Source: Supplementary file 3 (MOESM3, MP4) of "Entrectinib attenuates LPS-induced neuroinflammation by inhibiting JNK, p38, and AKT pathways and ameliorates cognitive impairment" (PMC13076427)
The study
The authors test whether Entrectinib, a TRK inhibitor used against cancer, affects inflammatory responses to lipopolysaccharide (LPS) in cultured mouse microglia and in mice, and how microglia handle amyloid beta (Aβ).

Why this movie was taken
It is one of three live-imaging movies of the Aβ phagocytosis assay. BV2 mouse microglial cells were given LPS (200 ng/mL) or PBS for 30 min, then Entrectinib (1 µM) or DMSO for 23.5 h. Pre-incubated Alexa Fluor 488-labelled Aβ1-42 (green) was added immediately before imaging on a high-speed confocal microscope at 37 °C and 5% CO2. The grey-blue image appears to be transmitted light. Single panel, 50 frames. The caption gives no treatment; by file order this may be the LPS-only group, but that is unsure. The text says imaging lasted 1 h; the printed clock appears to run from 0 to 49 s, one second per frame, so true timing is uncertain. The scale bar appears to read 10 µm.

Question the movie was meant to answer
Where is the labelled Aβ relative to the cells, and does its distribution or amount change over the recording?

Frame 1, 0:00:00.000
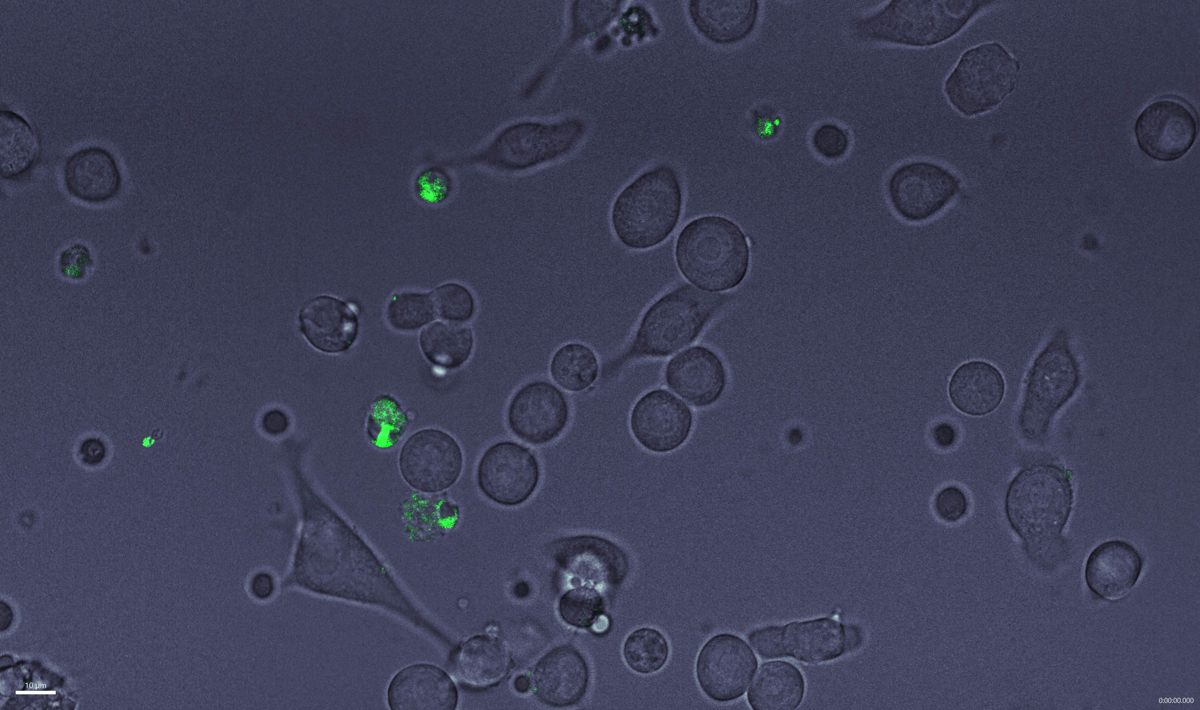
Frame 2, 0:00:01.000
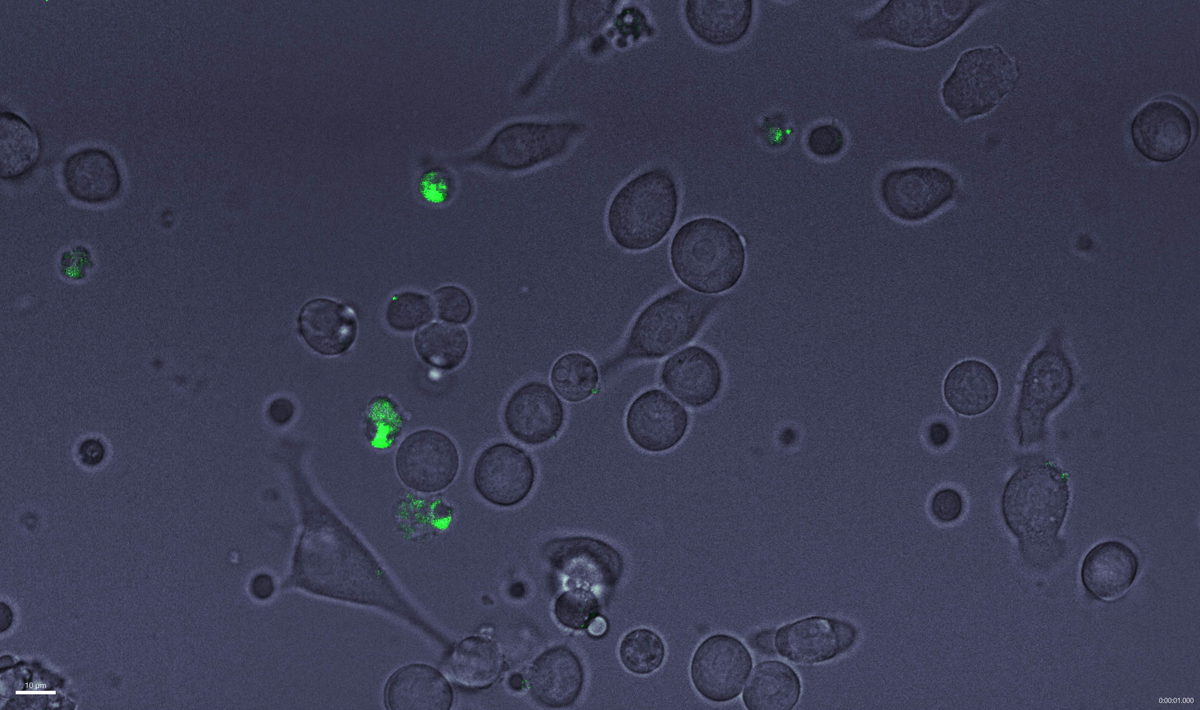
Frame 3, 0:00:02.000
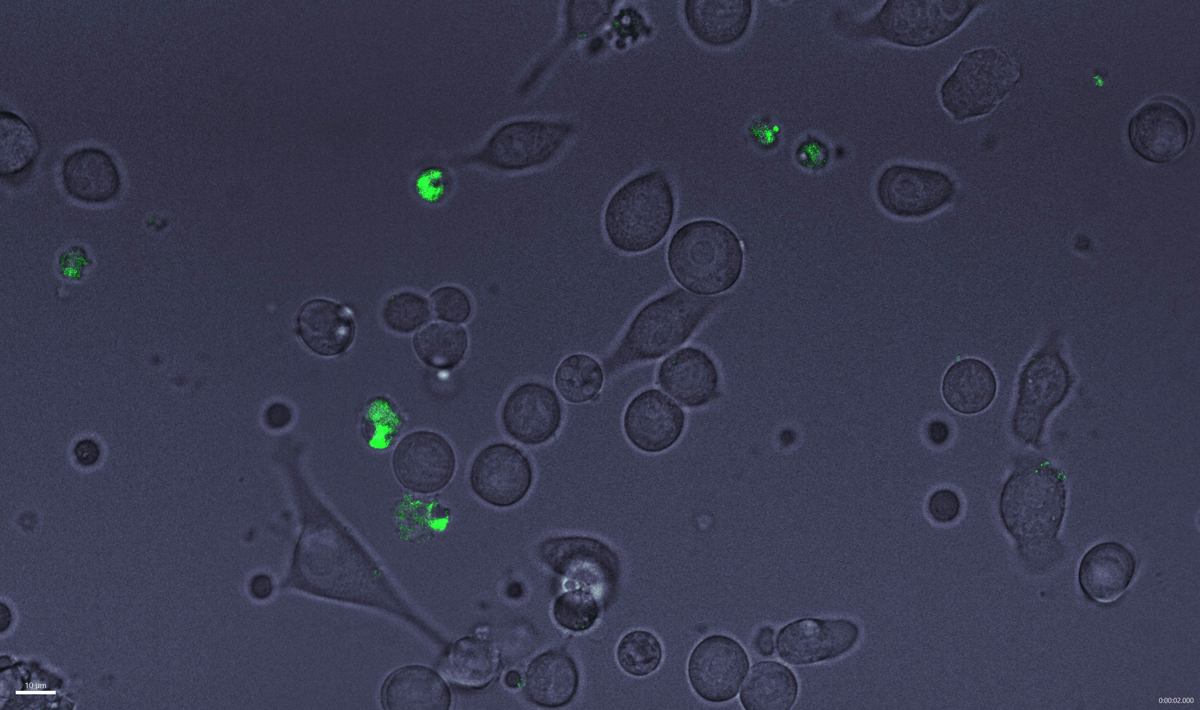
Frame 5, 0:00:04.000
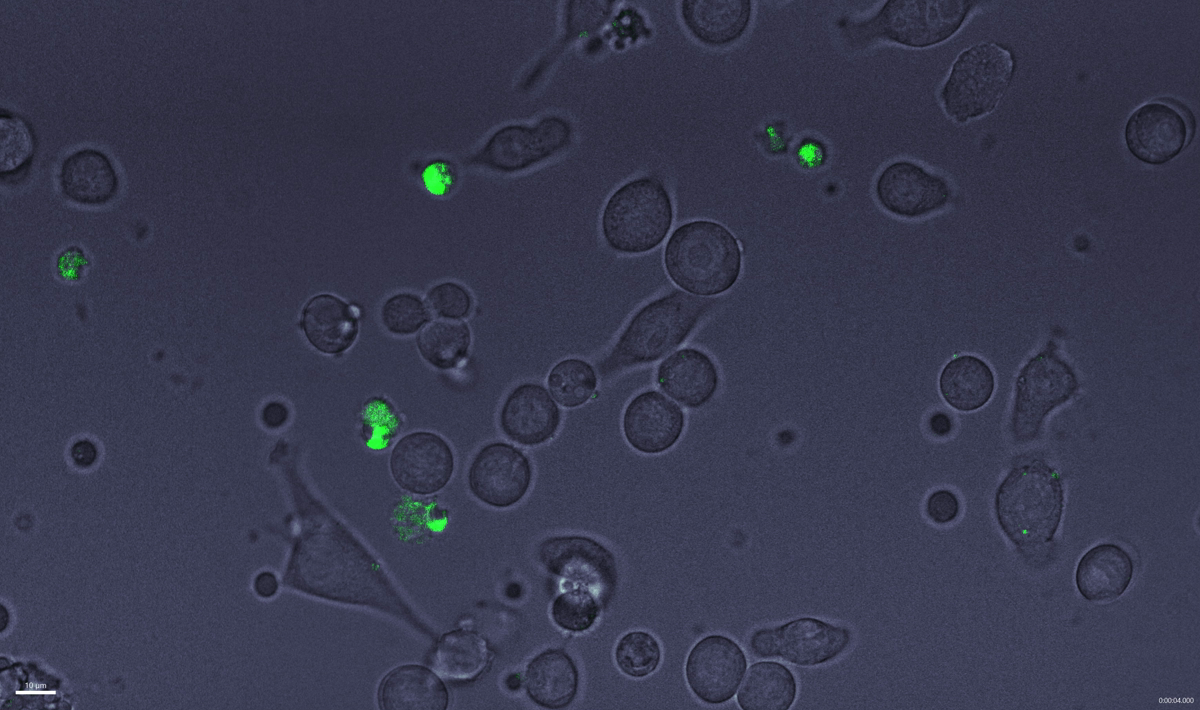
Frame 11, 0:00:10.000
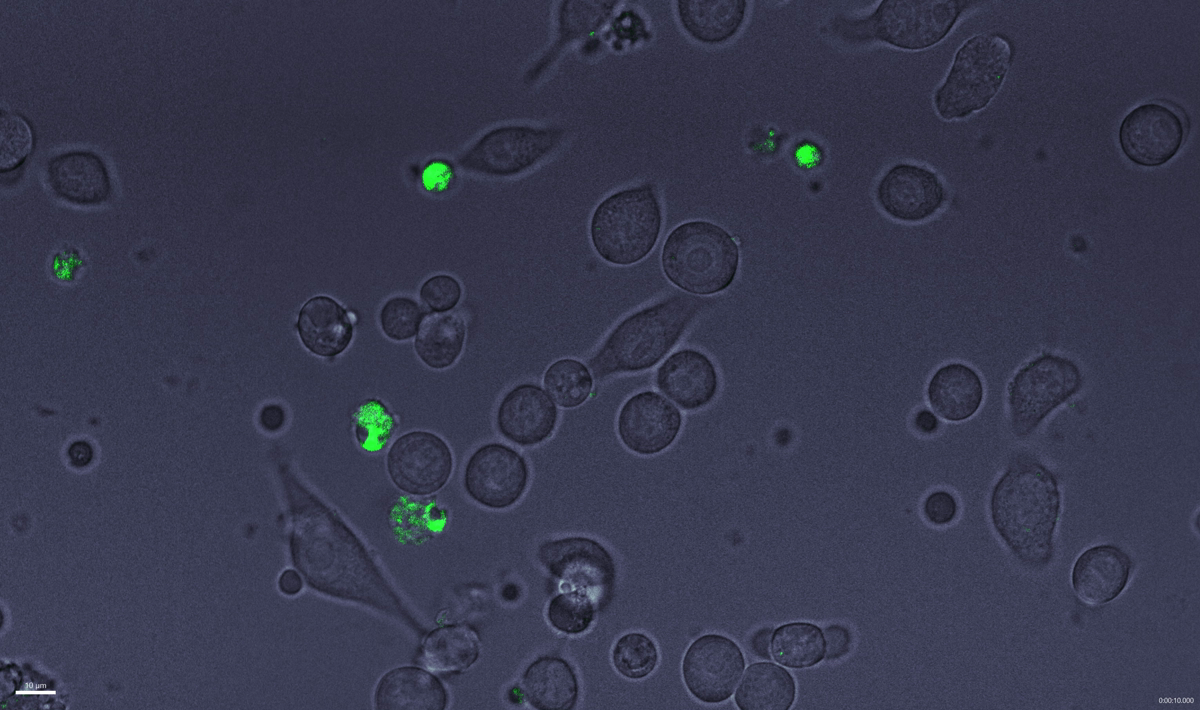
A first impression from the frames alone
Vacuoles become rounder and clearer before a cell collapses, and Aβ then loads the remnant from the side that already carried a speck. Seen: the cell begins with irregular dark internal patches, shows distinct round vacuoles by about frames 8-12, and collapses to a granular remnant by frame 13. Aβ builds up only afterwards, on the side where a marginal speck had flickered since about frame 6. The lower vacuolated cell stays intact and unlabelled, so vacuoles alone do not predict collapse. Inference: swelling death of the oncosis or methuosis type could precede rupture, and the pre-existing Aβ contact could mark a local weak or sticky patch, or even help damage the membrane. The speck may also just be a bystander that later seeds more binding.

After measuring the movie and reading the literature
Amyloid gathers on a burst cell's remains
A bubble-filled microglial cell bursts between two frames and labelled amyloid then builds up on its dark remains, and whether an amyloid speck on its edge beforehand had anything to do with the burst cannot be told from the few events filmed.

There is no death dye, no Aβ-free control and only one vacuolated collapse, so cause cannot be tested here. What is seen is clear. A round microglial cell full of vacuoles, about 12 µm across, is whole in frame 12 and a granular remnant in frame 13, while its neighbours stay in place. Apart from a speck on its margin it carries almost no label before rupture; afterwards green rises from 2,170 units in frame 14 to over 35,000, late values being clipped. A similar vacuolated cell stays whole and dark.

The first reading needs correcting. Round vacuoles are present from the start, their number does not rise, and the cell does not measurably swell. They become modestly clearer, from 15 to 21 in contrast, but the comparison cell later reaches similar contrast without collapsing, and the field was settling in frames 1-5. Oncosis or methuosis is unproven. The speck is there by frame 2. At frame 13 it lies apart from two dark chunks; the first load is on the right chunk, about 5 µm away, and the opposite chunk loads weakly afterwards. The right chunk matches a dark patch inside the intact cell.

Other bodies in the movie give a mixed answer. Loading followed 3 of 3 abrupt collapses. In one, a small smooth sphere, green appeared on the lower margin two frames before collapse and then grew there. That fits the first reader's idea and counts against mine, although the green might be the first sign of membrane failure. In another the load was central with no measured rim speck. So the load lay at an earlier patch in 1 of 3. A fourth cell broke into blebs and stayed nearly unlabelled, so not all dying cells load. One intact cell carried a much brighter rim aggregate from frame 16 to 50. The full sequence was seen in 0 of 2 other movies.

The best explanation is that a sick cell ruptured and its exposed remains bound Aβ, with the speck probably a bystander in this cell. Passive binding and the identity of the dark patch are inference.

The source text passages, Fig. 4 and all supplementary legends describe internalised Aβ; the supplementary images could not be opened. Aβ growth on dead-cell husks is known in PC12 cells, where aggregation came before death. What is left is a single case with the order reversed, and a caution that green in a field can include corpses.

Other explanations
1) Aβ contact damages the membrane. For: speck on cell A at least 11 frames before rupture; green on the sphere two frames before collapse. Against: 1 intact cell kept a brighter rim aggregate for 34 frames; many spots elsewhere without general collapse by eye; body (830,140) had no thresholded rim speck. Likelihood 0.1.

2) Earlier Aβ marks a weak or sticky patch, or seeds the load. For: the sphere, 1 of 3 at the same site; cell A same half, and its mass later lies lower right. Against: cell A's first load is 5 µm away and its opposite chunk also loads; body (830,140) loads centrally. The sphere's green could be the first sign of membrane failure, since its texture changes in the same frame. A merger of speck with load between f13 and f14 in cell A could be missed. Likelihood 0.3.

3) Swelling death (oncosis, methuosis). For: vacuoles, abrupt rupture. Against: no measurable swelling, vacuoles from f1, comparison cell persists. Lytic rupture is likely; the pathway cannot be told.

4) Vacuole change is focus or rotation. For: settling in f1-5, shifting internal pattern. Against: contrast stays higher after settling and not in the lower cell. About 0.5 for this component.

5) Collapse is a focus jump or float-away. Against: neighbours stay in place and granular chunks remain. Below 0.03.

6) Autofluorescence of dead material. Against: signal grows for 37 frames; no dye-only control exists.

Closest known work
PMC7297742 (opened) is nearest: real-time confocal Aβ42 on PC12 cells. Same: Aβ stays on the dead-cell 'husk' and more adds. Different: heavy surface aggregation at 20 µM with quantum dots precedes and is said to cause death; here cell A had only a speck before rupture and internal chunks load afterwards. New: the order (rupture first, then loading) and the load site on a dark internal patch, in 1 BV2 cell.

PMC8737330 (opened): cites Baik et al. 2016 for microglial death after Aβ uptake feeding plaques. Same theme; in vivo graft study, and no pre-loaded cell here.

PMC12728130 (abstract only): microglial ASC specks seed Aβ; no marker here. PMC4329815 and PMC8261248 (abstracts only): methuosis and fluid-uptake vacuolation; similar look, untested mechanism. PMC10418347 (abstract only): Aβ oligomer-induced microglial death; no rim-speck link in the abstract.

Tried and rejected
Speck as load site: fails for cell A and body (830,140), holds for the small sphere, so neither accepted nor excluded. Swelling: none in radius fits of A; the sphere's dark area rises only from 513-549 to 571 px before collapse. New vacuole formation: blob counts flat. 'All dying cells load': rejected, a blebbing cell stayed nearly unlabelled. Frame-difference search for collapses did not list the known collapse among its top events, so its silence is not evidence. Misplaced windows were redone: rim aggregate (redone 39) and fragmenting cell and sphere (redone 41). A granular speckled cell in the third movie stayed granular for 50 frames; another main-movie cell became granular without collapsing. Base rate of rim specks per intact cell was not properly scored; 24 and 35 green spots were marked in f12 and f33, many on remnants.

